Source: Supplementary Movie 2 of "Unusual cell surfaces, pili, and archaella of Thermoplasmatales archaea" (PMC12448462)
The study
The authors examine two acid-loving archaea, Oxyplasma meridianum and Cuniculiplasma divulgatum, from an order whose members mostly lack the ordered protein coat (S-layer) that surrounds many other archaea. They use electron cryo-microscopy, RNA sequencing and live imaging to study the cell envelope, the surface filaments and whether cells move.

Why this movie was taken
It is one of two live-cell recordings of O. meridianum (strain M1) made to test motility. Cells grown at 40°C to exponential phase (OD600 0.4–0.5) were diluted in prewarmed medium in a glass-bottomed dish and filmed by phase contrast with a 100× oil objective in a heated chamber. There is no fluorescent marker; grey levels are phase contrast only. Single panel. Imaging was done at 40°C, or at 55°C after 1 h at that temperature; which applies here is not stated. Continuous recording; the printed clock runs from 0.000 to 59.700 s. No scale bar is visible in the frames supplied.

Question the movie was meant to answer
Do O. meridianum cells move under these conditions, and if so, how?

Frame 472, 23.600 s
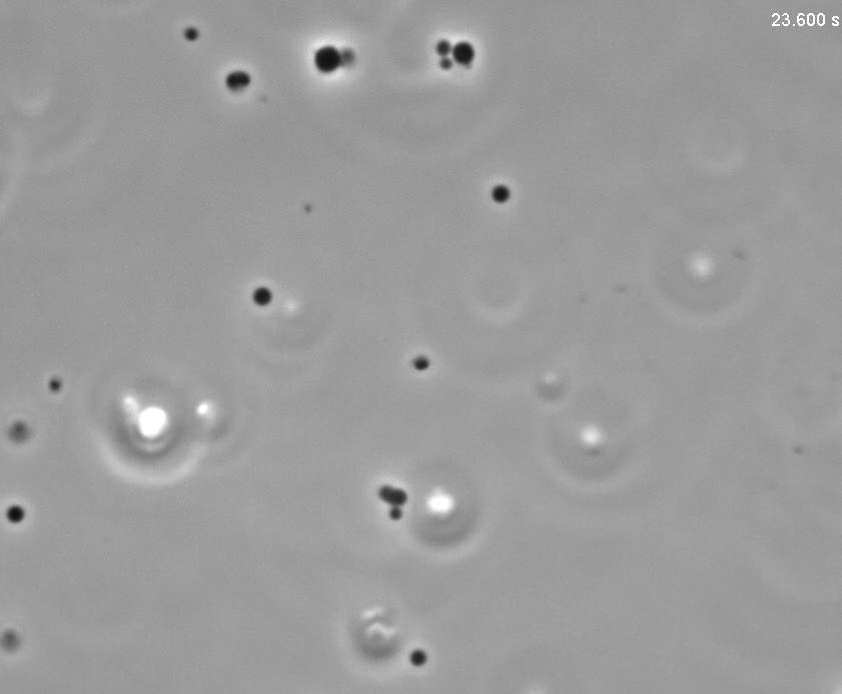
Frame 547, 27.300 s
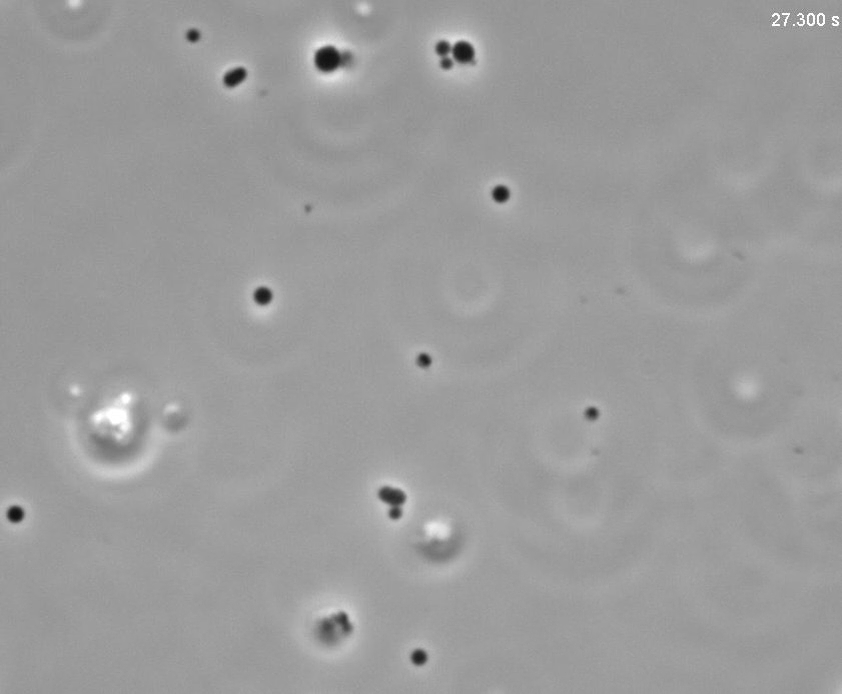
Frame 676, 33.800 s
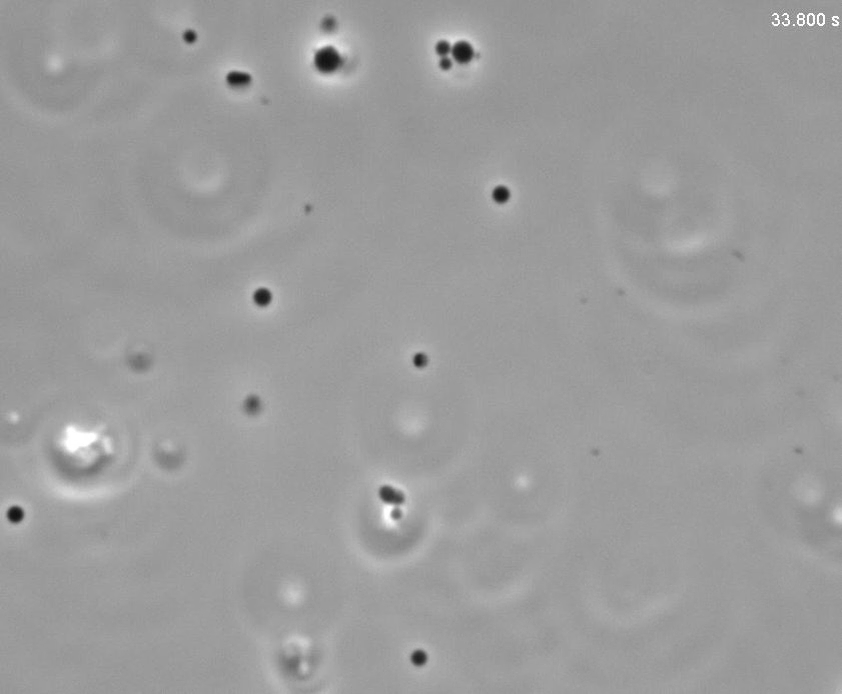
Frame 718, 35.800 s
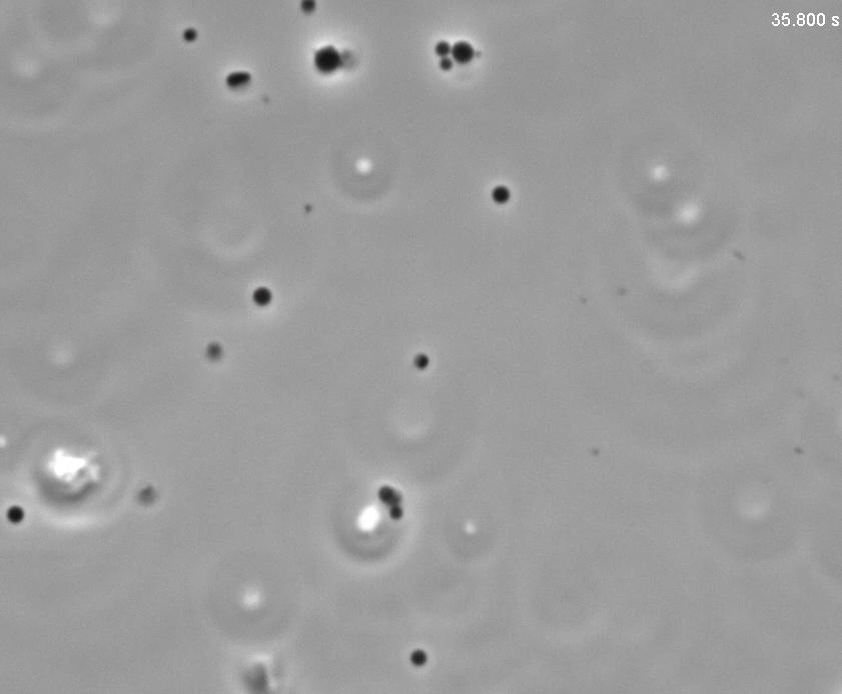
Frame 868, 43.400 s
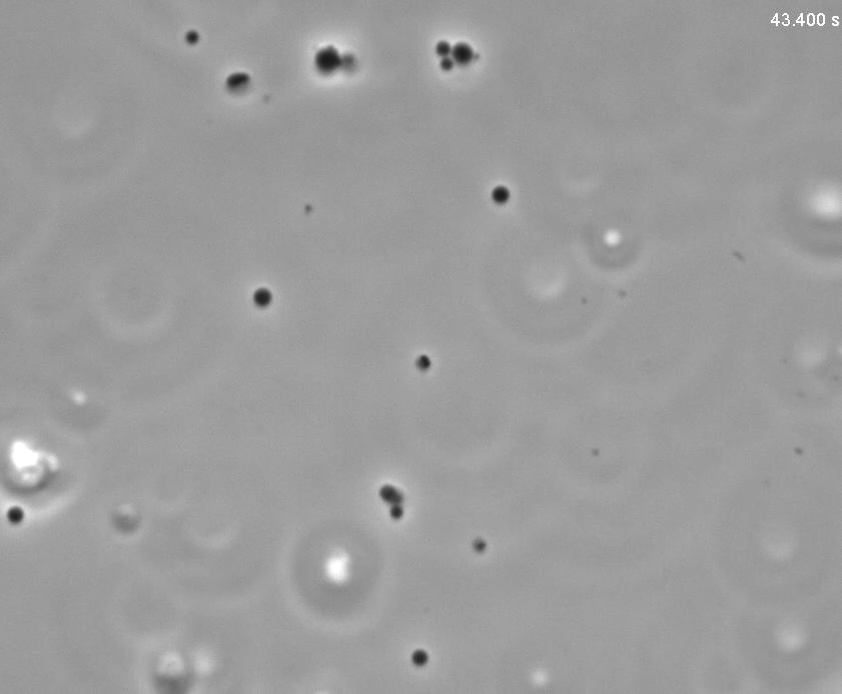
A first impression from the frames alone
The swimmer's loop is probably tilted in depth, pointing to a wide three-dimensional helix rather than circling along the glass. Seen: the cell always bends clockwise as displayed, and its loop is roughly 15-20 cell diameters wide by eye. Its focus changes along the way: sharp at about 29-33 s, blurring by 34.1 s, bright-centred at 35.8 s, sharp again at 39.2 and 40.9 s, bright-centred at about 42.6 s. Established: a rotating filament beside a wall bends a swimmer's path with a fixed handedness, and this effect weakens away from the wall. Inference: the same bend continues across depth changes, so an off-axis or asymmetric set of archaella driving a wide helix competes with the surface effect. One turn from one cell cannot decide.

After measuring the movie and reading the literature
One archaeon loops clockwise; helix not shown
One swimming Oxyplasma cell (1 of 4 directed movers examined) makes nearly a full clockwise turn while going in and out of focus, but the bend weakens in most of its out-of-focus stretches and the focus changes do not fit a single tilted loop, so a wide helix is not demonstrated.

What the claim needs and lacks comes first. A wide helix needs height measured along the track, many swimmers near and far from the glass, and known image orientation. None is available here, and the substitute tests that could be run do not support it.

The observation is mostly real, in one cell and one turn. The cell enters from the right at about 27.3 s out of focus, becomes a sharp disc, passes below the central trio, climbs the left side, rounds the top, descends past the trio and leaves at the bottom at about 42.7 s. It moves at about 6-7 um/s, and the loop is about 25 um wide, larger than first judged. Net turn is about 345 degrees clockwise as displayed, but the first two seconds and probably the last one are not clockwise. Attached cells stay sharp meanwhile, so the swimmer itself changes height.

A tilted loop predicts one orderly rise and fall per turn. Focus shows two to five excursions, depending on threshold. A tilted plane or a single depth cycle fits no better than random depth with the same memory (P = 0.083 and 0.15 over the loop).

The first reader's refutation test, curvature falling to zero away from the glass, is partly met. In two of three bright, out-of-focus bouts the bend is about zero or reversed; in the third (35-36 s) it continues at about 0.3 rad/s. The bright drop gives P = 0.01-0.18, depending on smoothing. A plain correlation of turn rate with focus is near zero, because bending is strongest at intermediate blur and varies twofold at equal sharp focus. This weakens the helix, raises wall-driven circling, and settles neither.

Two results go against a purely passive account. One-signed turning exceeds rotational diffusion at matched noise (P about 0.001-0.005), although the cell was chosen because it loops. Its focus changes over 1 s are matched by only 6 of 58 floating objects, so it probably also swims up and down.

Among directed movers in the two O. meridianum movies, 2 of 4 turn net clockwise, one of them slow and of both signs; the other 2 turn slightly the other way. No species-wide handedness can be claimed.

The paper already shows this cell and path as straight arrows in Supplementary Fig. 15a, at 55 C; the species' reported growth limit is 52 C. Curvature and depth are not discussed in the passages read. In haloarchaea, 3D tracking found small helices and little effect of wall distance on curvature. What remains is one measured, handed turn of unknown cause.

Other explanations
Wall-driven circling (about 30%). For: fixed sense, mostly near focus; bend about zero or reversed in 2 of 3 bright bouts, as the first reader's own refutation test asks. Against: the bend persists at 35-36 s; it is strongest when part-blurred, not sharpest; it varies twofold at equal sharp focus; P for the bright drop is not consistently below 0.05. That attached cells mark the glass plane is assumed.
Wide intrinsic helix or tilted loop (about 8%). For: 1 of 3 bright bouts keeps the bend; species has up to 8 filaments per cell; tilted plane reaches 48% in the loop. Against: no ordered depth signal above chance, bend lost in 2 of 3 bright bouts, only 2 of 4 movers net clockwise.
Pure rotational diffusion with post-hoc choice (about 12% alone). For: selected track; P reaches 0.02-0.05 at rotational diffusion 0.3-0.4 per s. Against: P below about 0.005 at matched step noise.
Artefacts rejected: focus drift (attached cells stay sharp); flow (about 4 px/s against 100); identity swap (continuous track; the authors mark the same cell). Phase-contrast coma moves the centroid roughly 10 px at dark/bright changes (inferred), so curvature at those moments is unreliable.

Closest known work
Nearest opened: PMC7478972 (keyword passages), haloarchaea tracked in 3D. Same: archaellum-driven swimming with helical motion. Differs: small-amplitude helix attributed to archaellum rotation; rotational diffusion about 0.08 per s; no 25 um loop in the passages read.
PMC12423643 (opened): 3D tracks of two archaeal and four bacterial species near walls; archaeal curvature varies little with wall distance, curvature unsigned.
PMC12448462 (source, opened): same cell and path as arrows.
PMC6356978 (keyword passages): simulated two-flagellum cells near walls circle either way, go straight or escape.
PMC6509185 (keyword passages): Haloferax reverses and runs mostly linearly; no circling found there.
PMC11349054 (keyword passages): species description, cocci about 1 um, up to 8 filaments, growth to 52 C.
Abstracts only: PMC4438609 (E. coli circles near surfaces); PMC7010408 (magnetotactic cocci on double-helical paths).
Left as new: a signed, near-360 degree turn measured in one coccoid Thermoplasmatales cell; nothing about mechanism.

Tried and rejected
Population handedness score: too few directed movers; the two fastest linked tracks are pieces of this swimmer. Depth calibration from Movie 3's refocus: no z values, and the index saturates near +70. Small side-to-side wobble as a short-pitch helix: residual rms 7 px, no larger than the coma shift. First automatic Movie 3 track jumped to the cluster, redone with seeds. My earlier statement that turning does not drop when bright was withdrawn after a check. Main movie tracked on alternate frames because the decoder kept every second one.

